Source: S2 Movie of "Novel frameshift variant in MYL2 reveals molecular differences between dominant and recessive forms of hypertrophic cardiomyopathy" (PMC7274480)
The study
The authors found a MYL2 (myosin regulatory light chain) variant in a family with infantile heart muscle disease. They test human MYL2 versions in cultured cells and in Drosophila hearts in which the fly counterpart, Mlc2, is knocked down.

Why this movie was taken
It is the knockdown condition without any human MYL2, to be compared with a control larva (luciferase RNAi) and with larvae also given human MYL2. A crawling third-instar larva, raised at 29°C, is held on double-sided tape, dorsal side to the camera, and filmed on a fluorescence microscope. Hand-GAL4 drives both Mlc2 RNAi and the membrane reporter CD8-mCherry (red), which the paper reports in heart muscle cells and in neighbouring pericardial cells. The measured region is the heart between the posterior A7-A8 denticle belts. Single panel, no labels, clock or scale bar. The methods give 15 s recordings; the frame interval is not stated, and some frames are repeats.

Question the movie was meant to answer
How does the heart tube move, and how does its width change over time, when Mlc2 is knocked down?

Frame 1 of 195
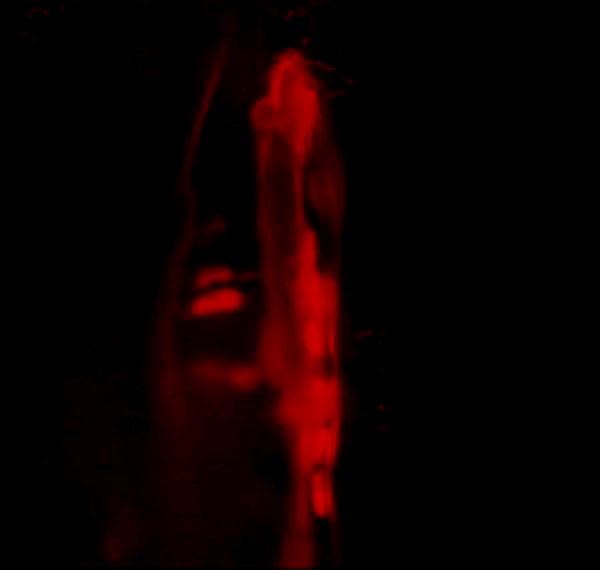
The fly larva's heart is a dorsal tube whose wall is formed by two rows of thin, striated cardiomyocytes. The wider posterior chamber pumps hemolymph forward into a narrower aorta [PMC5715677], and pericardial nephrocytes beside it filter that fluid. In a normal beat, calcium frees actin for myosin, the circularly arranged myofibrils shorten and the lumen narrows. The wall then springs back, helped by its own elasticity and the alary muscles that anchor it. Mlc2 encodes the regulatory light chain, which stiffens the myosin lever arm and, when phosphorylated, promotes cross-bridge recruitment. Depleting it should weaken force and disturb sarcomere assembly, so the experiment asks how far the wall can still move inward and what resting width it keeps.

In this frame CD8-mCherry outlines what is probably the heart: two roughly parallel walls enclosing a dimmer, open lumen. Just beyond this open stretch the tube stops at a bright, rounded end beside cuticular denticles, while in the other direction it tapers. The rounded end is therefore probably the posterior end of the heart, and the tapering side leads toward the aorta. Brighter, lumpy tissue along one side and across the tapering stretch is probably pericardial cells overlapping the tube, which hides much of the wall there. The transverse bright bodies on the other side could be displaced pericardial cells or other labelled tissue; I cannot tell. The lumen is open, but one frame cannot distinguish a relaxed heart from a dilated, weakly contracting one, nor show that knockdown succeeded.

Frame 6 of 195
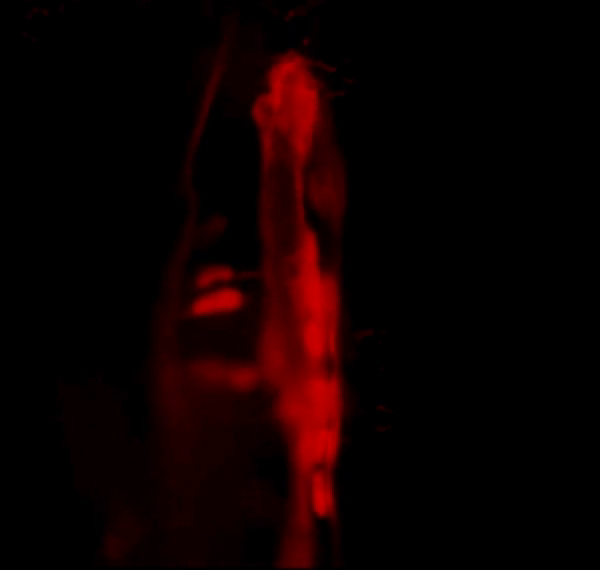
The Mlc2-knockdown heart is still beating: in the open stretch next to the rounded end, both walls move apart abruptly by frame 4, then come back mostly by frame 5 and narrow slightly further by frame 6. The walls move in opposite directions, and the dark gap between the tube and the flanking cell closes as the tube widens, so this is real filling and emptying rather than the larva shifting.

The outer width falls by roughly a quarter from its widest to its narrowest, and a lumen is still visible between the walls at the narrowest point. The cardiomyocytes therefore keep some shortening, probably from residual Mlc2 or from myosin working with less light chain. Outward recoil probably comes from wall elasticity and the alary muscles. Whether this stroke is reduced needs the control larva, and sparse sampling may miss the true extremes.

The first frame now reads as a mostly contracted heart, not a relaxed one. Overlying tissue still hides much of the wall toward the aorta.

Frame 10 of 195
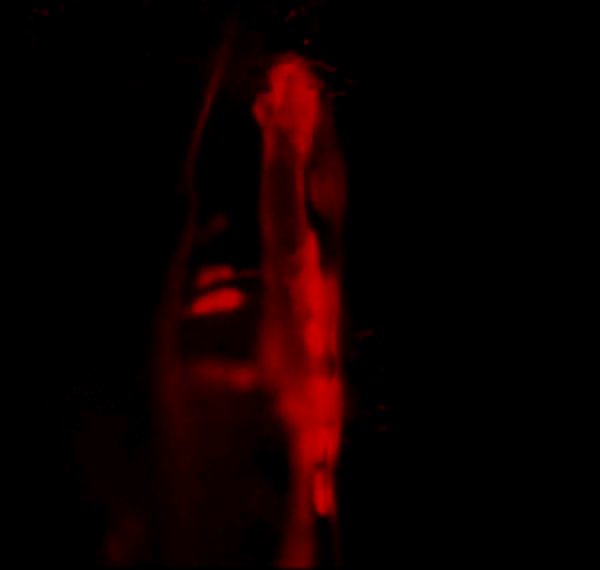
The Mlc2-knockdown heart completes a second beat, so the pumping is repeating. From its contracted state the chamber mostly fills within one frame, widens a little further in the next, then contracts mostly within another and narrows slightly more at the end. It loses a quarter to a third of its outer width and keeps a visible lumen, so neighbouring beats reach similar limits here. This suggests the remaining motor activity sustains a regular stroke, at least briefly; sampling is too coarse to judge rhythm or the speed of shortening.

During filling, the flanking labelled cells and the fine strand linking them to the wall shift slightly along the body axis, away from the rounded end of the heart, then return as it contracts. They are probably tethered to the heart through matrix, or perhaps through alary attachments. Such links could store some energy for recoil, but this cannot separate them from the wall's own elasticity. In the stretch covered by bright cells, toward the aorta, only the uncovered edge of the wall can be followed, and it moves less.

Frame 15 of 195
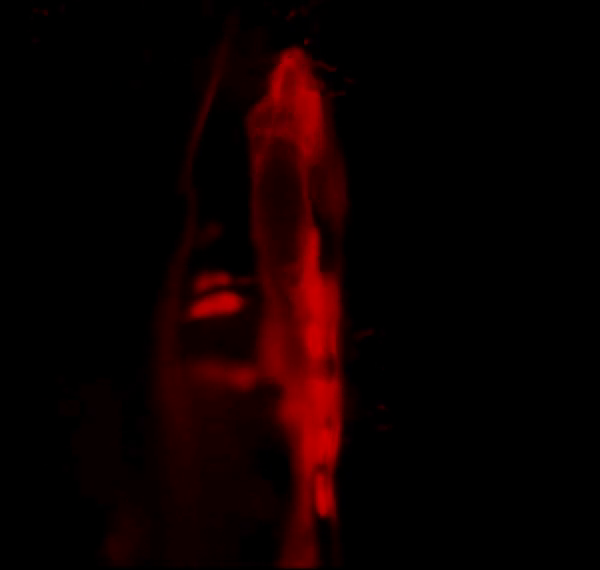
The knockdown heart is sampled contracted and then fills abruptly. Frames 10 to 13 are one repeated image, so they do not show the wall being held; the next new view, frame 14, is also narrow, and by frame 15 the cardiomyocyte walls have sprung apart. The lumen broadens into a spindle and the gap to the flanking cell closes again. The tube reaches about the same width as in earlier beats, so filling has not been lost.

Opening within a single sample fits cross-bridges letting go as calcium falls, after which stored elastic strain drives fast recoil. How long the wall stayed under active tension beforehand cannot be told, because time may have passed unseen during the repeats, possibly enough for another beat. Nothing here shows that reduced Mlc2 prolongs contraction.

The flanking cells and connecting strand shift along the body axis with this filling too, supporting mechanical coupling to the wall. The stretch covered by bright cells still moves little.

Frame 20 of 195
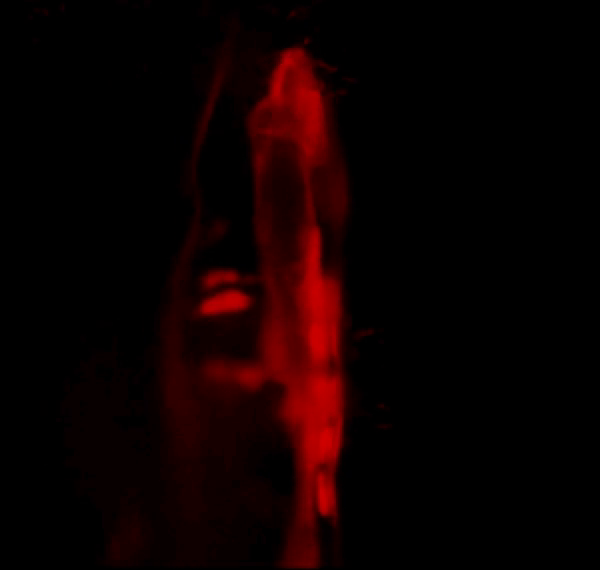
The knockdown heart completes a short, shallow contraction and then fills again. From the wide state at frame 15 it remains open for one more frame. The cardiomyocyte walls then draw together at frame 17, by about a fifth and less far than in the beats before, narrowing the lumen and reopening the gap to the flanking tissue. By the next frame the chamber has begun to refill; it finishes widening one frame later and is still open now.

The narrow state appears in only one sample, so contraction can be brief. Its shallower depth may reflect weaker recruitment of cross-bridges in this beat, variable pacemaking, or a true minimum that fell between samples. Re-expansion within about two samples still fits elastic recoil.

Between frames 19 and 20 the flanking bright cells and the lateral strand beyond them shift toward the heart while its lumen stays open. Since the wall did not contract, this is probably body-wall or whole-larva movement, so displacement of these cells alone is not a reliable sign of a heartbeat.

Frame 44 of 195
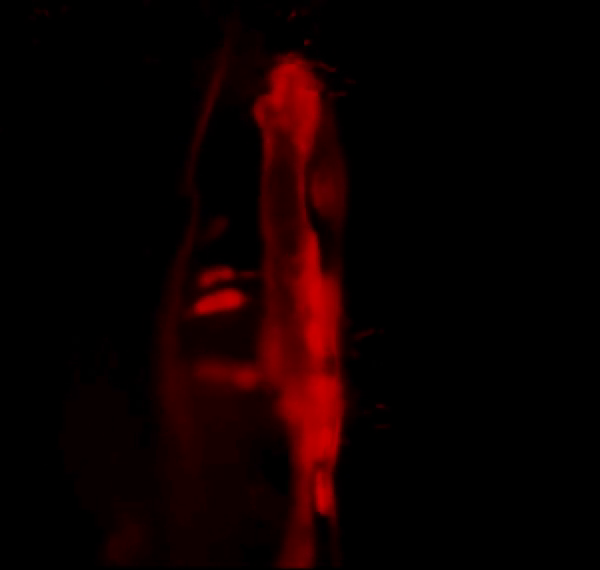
The knockdown heart keeps cycling between the same filled and contracted states, with no visible sign of progressive dilation or loss of stroke. The chamber is wide at frame 20 and again at frame 40, and narrow at frames 32 and 44. The outer width still falls by roughly a quarter to a third, and the lumen stays open at its narrowest. Residual cross-bridge activity is therefore enough to keep returning the wall to similar limits. An open lumen at full contraction would fit weakened shortening, but it could also be normal here; only the control can tell.

The rounded end of the heart also follows the beat. It draws in toward the open stretch when the cardiomyocyte walls close, then spreads outward again on filling, while nearby cuticular structures stay put. It is probably part of the heart wall or tightly bound to it, so contraction may have a small lengthwise component, although tilting cannot be excluded. Its blind, rounded shape fits the posterior end of the heart. The flanking cells' approach toward the heart has largely reversed, in keeping with transient body movement.

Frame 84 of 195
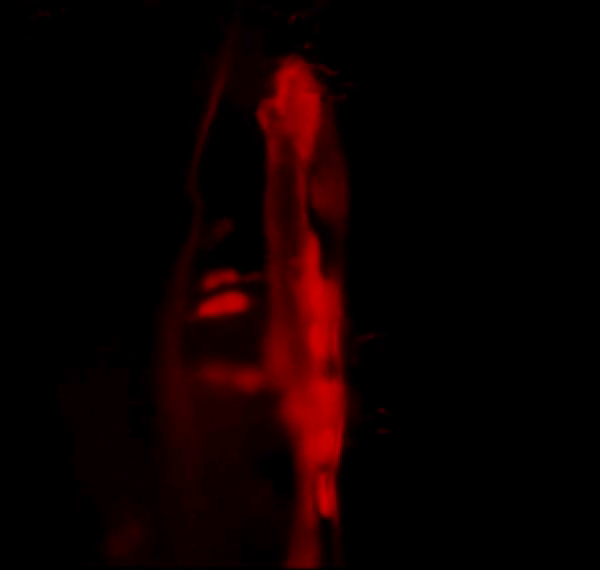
The Mlc2-knockdown heart goes on beating, but after the beat near frame 47 its filled width becomes smaller, by about a tenth, while the contracted width changes little. The stroke measured here is therefore somewhat shallower, about a quarter of the outer width. The heart, the lateral strand and the flanking cells have meanwhile shifted sideways together, so body movement or tilting may have changed the projected width; reduced filling of the chamber is also possible.

In the cycle leading up to this frame, the cardiomyocyte walls spread over two samples, closing the gap to the flanking tissue. They then draw in over several samples and end narrow, with the lumen still visible. Other beats in this stretch open in one sample. Weakened myosin might slow the graded narrowing, but repeated images lengthen it and the control is missing, so no conclusion follows. Brief openings could also be missed.

The tube is slightly narrower here than at frame 44, which probably caught a contraction not quite finished; this need not mean stronger beats.

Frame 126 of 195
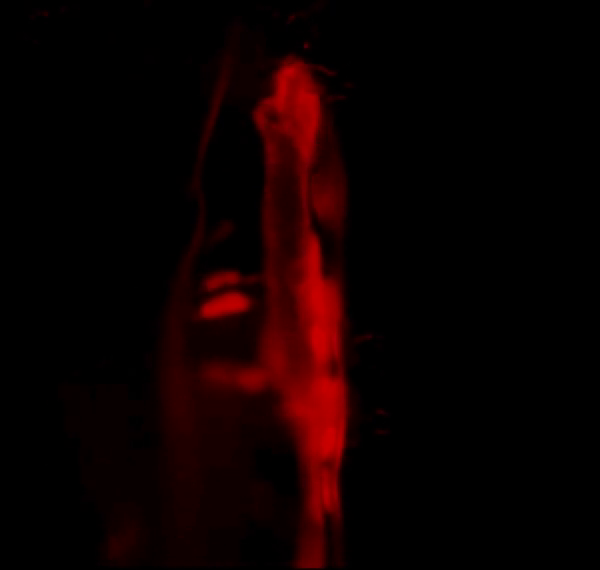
The Mlc2-knockdown heart is still working, so weakened motor activity has not led to visible dilation or fading stroke over this stretch. The chamber opens again and again to about the width seen just before frame 84. In one cycle it appears wide in each of several samples, then narrows by about a quarter in one step, keeping its lumen. It soon refills, and after further beats is partly contracted again now. The slight extra width compared with frame 84 is therefore beat phase, not remodelling.

This rapid closure shows that the stepwise narrowing at frame 84 is not a fixed feature of these beats, which weakens the idea of slowed shortening; uneven sampling could explain both.

As the tube fills, the rounded end spreads into a broad cap crossed by a thin, curved membrane line. With contraction it gathers into a small ring. It is probably a fold of the heart wall, perhaps at an ostium, or a stretched pericardial cell. The valve that separates heart from aorta lies at the other end of the chamber [PMC5715677], so it is a less likely source if this end is posterior. No flow is visible to tell whether the fold gates hemolymph.

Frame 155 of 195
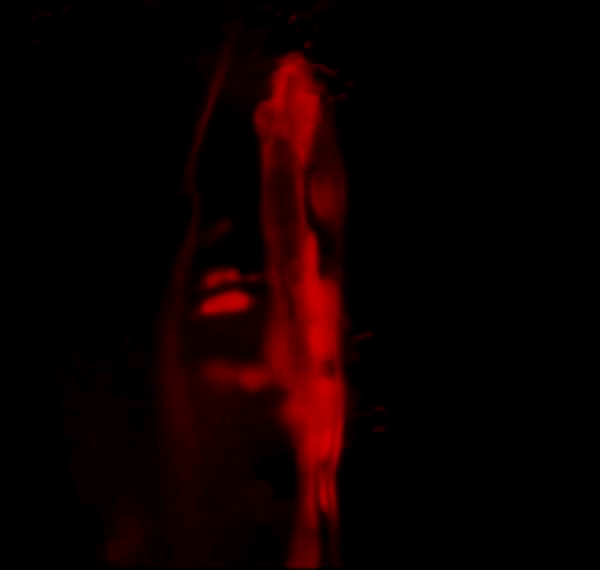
The Mlc2-knockdown heart still alternates between filled and contracted states, with no visible dilation or failure. Its filled width has grown back toward that of the opening beats as the body shifts back, so the change may come from tilt rather than from filling. One refilling is only partial before the walls draw together again, then the chamber opens wide in the next new sample. The last closure is graded: the tube narrows partly, appears at much the same width in a repeated image, then is fully narrow by frame 154 and remains so in this frame.

That final narrowing goes a little further than the contraction before it, taking roughly a quarter to a third off the filled width. Stroke therefore varies somewhat from beat to beat, or sampling catches different points in the contraction. Variable calcium release or cross-bridge recruitment could produce this, but the movie measures neither. Residual motor activity evidently still shortens the wall, and the lumen remains visible.

Beyond the open stretch, toward the aorta, the lumen now appears as a thin slit, so the narrowing probably extends further that way than the overlying cells let us see. A brief shared shift of heart, flanking cells and lateral strand around frame 150 is probably body movement.

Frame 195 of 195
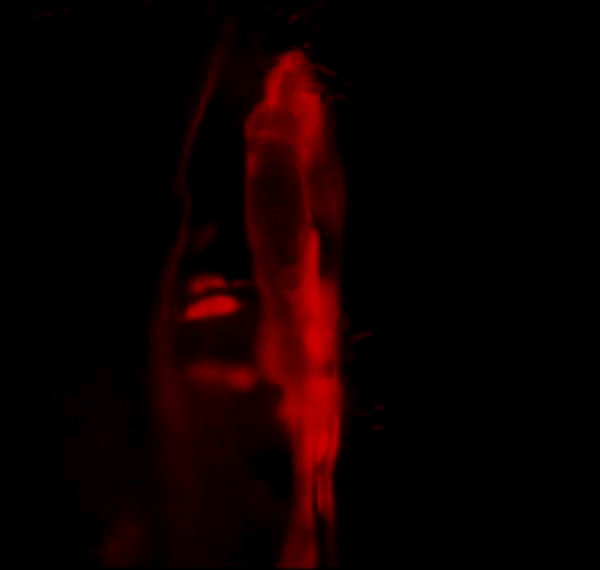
The knockdown heart ends the movie filled, after more of the same cycling. Its last fillings are the widest of the recording, slightly above those of the first beats, while the contracted width is unchanged, so the stroke here is as large as any seen, roughly a third of the outer width. The heart and lateral strand have also moved sideways, and filled width has followed that movement through the movie, so tilting may contribute; lasting dilation is not shown.

In the final cycle the chamber springs wide, closes mostly in a single step and is narrow in the next samples, one of them repeated, then reopens over the last two frames. Fast opening again fits elastic recoil after cross-bridges release, and single-step closure argues against consistently slow shortening, within the limits of this sampling. A prolonged contracted hold is not established. The rounded end again spreads into a cap with its cross-line on filling and gathers to a ring on contraction, so it is mechanically coupled to the wall.

Overall, the cardiomyocytes retain rhythmic shortening, probably through incomplete Mlc2 loss or myosin that works with less light chain. Whether the stroke or resting width is abnormal can be judged only against the control and human-MYL2 larvae.

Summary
The larval heart pumps hemolymph when calcium-activated myosin shortens its cardiomyocytes and narrows the lumen. Wall elasticity, probably helped by alary muscles, then reopens it. Mlc2, the regulatory light chain, supports this force, so its knockdown should weaken contraction. Here CD8-mCherry outlines two opposing walls in an open stretch next to the heart's rounded, probably posterior end. The heart starts mostly contracted (frame 1), is open at frame 4 and narrow by 6, and completes a second beat by frame 10. It is narrow at 14, fills at 15, and is wide at 20 and 40 and narrow at 32, 44 and 84. Frame 126 is partly contracted, 154–155 fully narrowed, and 195 filled. About 31 fillings can be counted, one roughly every four or five distinct images. Large closures typically remove a quarter to a third of the outer width, yet the lumen stays visible. Filled width dips by about a tenth between frames 50 and 100 and is greatest at the end, following sideways movement of the body, while contracted width hardly changes. The wall neither dilates steadily nor fails. Residual light chain, or myosin working with less of it, probably sustains the stroke. Real times are unknown because the frame interval is unstated.

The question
The movie answers this partly. With Mlc2 knocked down, the tube still beats: both walls move inward and outward together. Contracted frames 10 and 44 against filled frame 195 show the range, a loss of roughly a third of the outer width. Opening and closing each take one to a few samples. About three of every ten frames repeat the image before, so apparent holds, such as frames 10–13, are not evidence of prolonged contraction, and a beat could be hidden in each. In the control larva (S1 movie) the tube is wider in the field and its lumen shrinks to a small remnant in the deepest contractions. Its typical fractional narrowing is about 30%, similar to the knockdown, though the extremes are further apart (about 41% against 34%). One larva each, with no scale bar, cannot show whether stroke or resting width is abnormal. Overlying cells obscure much of the wall toward the aorta, and knockdown efficiency is not shown.

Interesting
1. The rounded end spreads into a cap with a cross-line on filling (frame 195), gathers into a ring on contraction (127), and moves outward and inward with the beat. It could be an ostial fold of the terminal chamber, or a stretched pericardial cell. Coupling to the wall is fairly certain, identity is not. Confocal imaging with ostial markers and tracer particles would test it.

2. Flanking cells shift a little along the body axis with the beats, which suggests matrix or alary tethering (moderate confidence). Larger sideways departures begin at frames 20, 50, 70, 90 and 150, with the lateral strand moving too. They are probably body movement, and their abrupt starts coincide with the first image of a repeated run, so part of the motion may have gone unrecorded. Tracking cuticle alongside, then cutting the tethers, could separate tethering from body movement.

3. Filled width rises and falls with the sideways position of the body (strong correlation across beats). Tilting of the larva could change the projected width, or body-wall tension on the attachments could change filling; tilt seems likelier, with low confidence. Timestamped imaging with depth information, or cross-sectional imaging, in knockdown and control larvae would tell these apart.

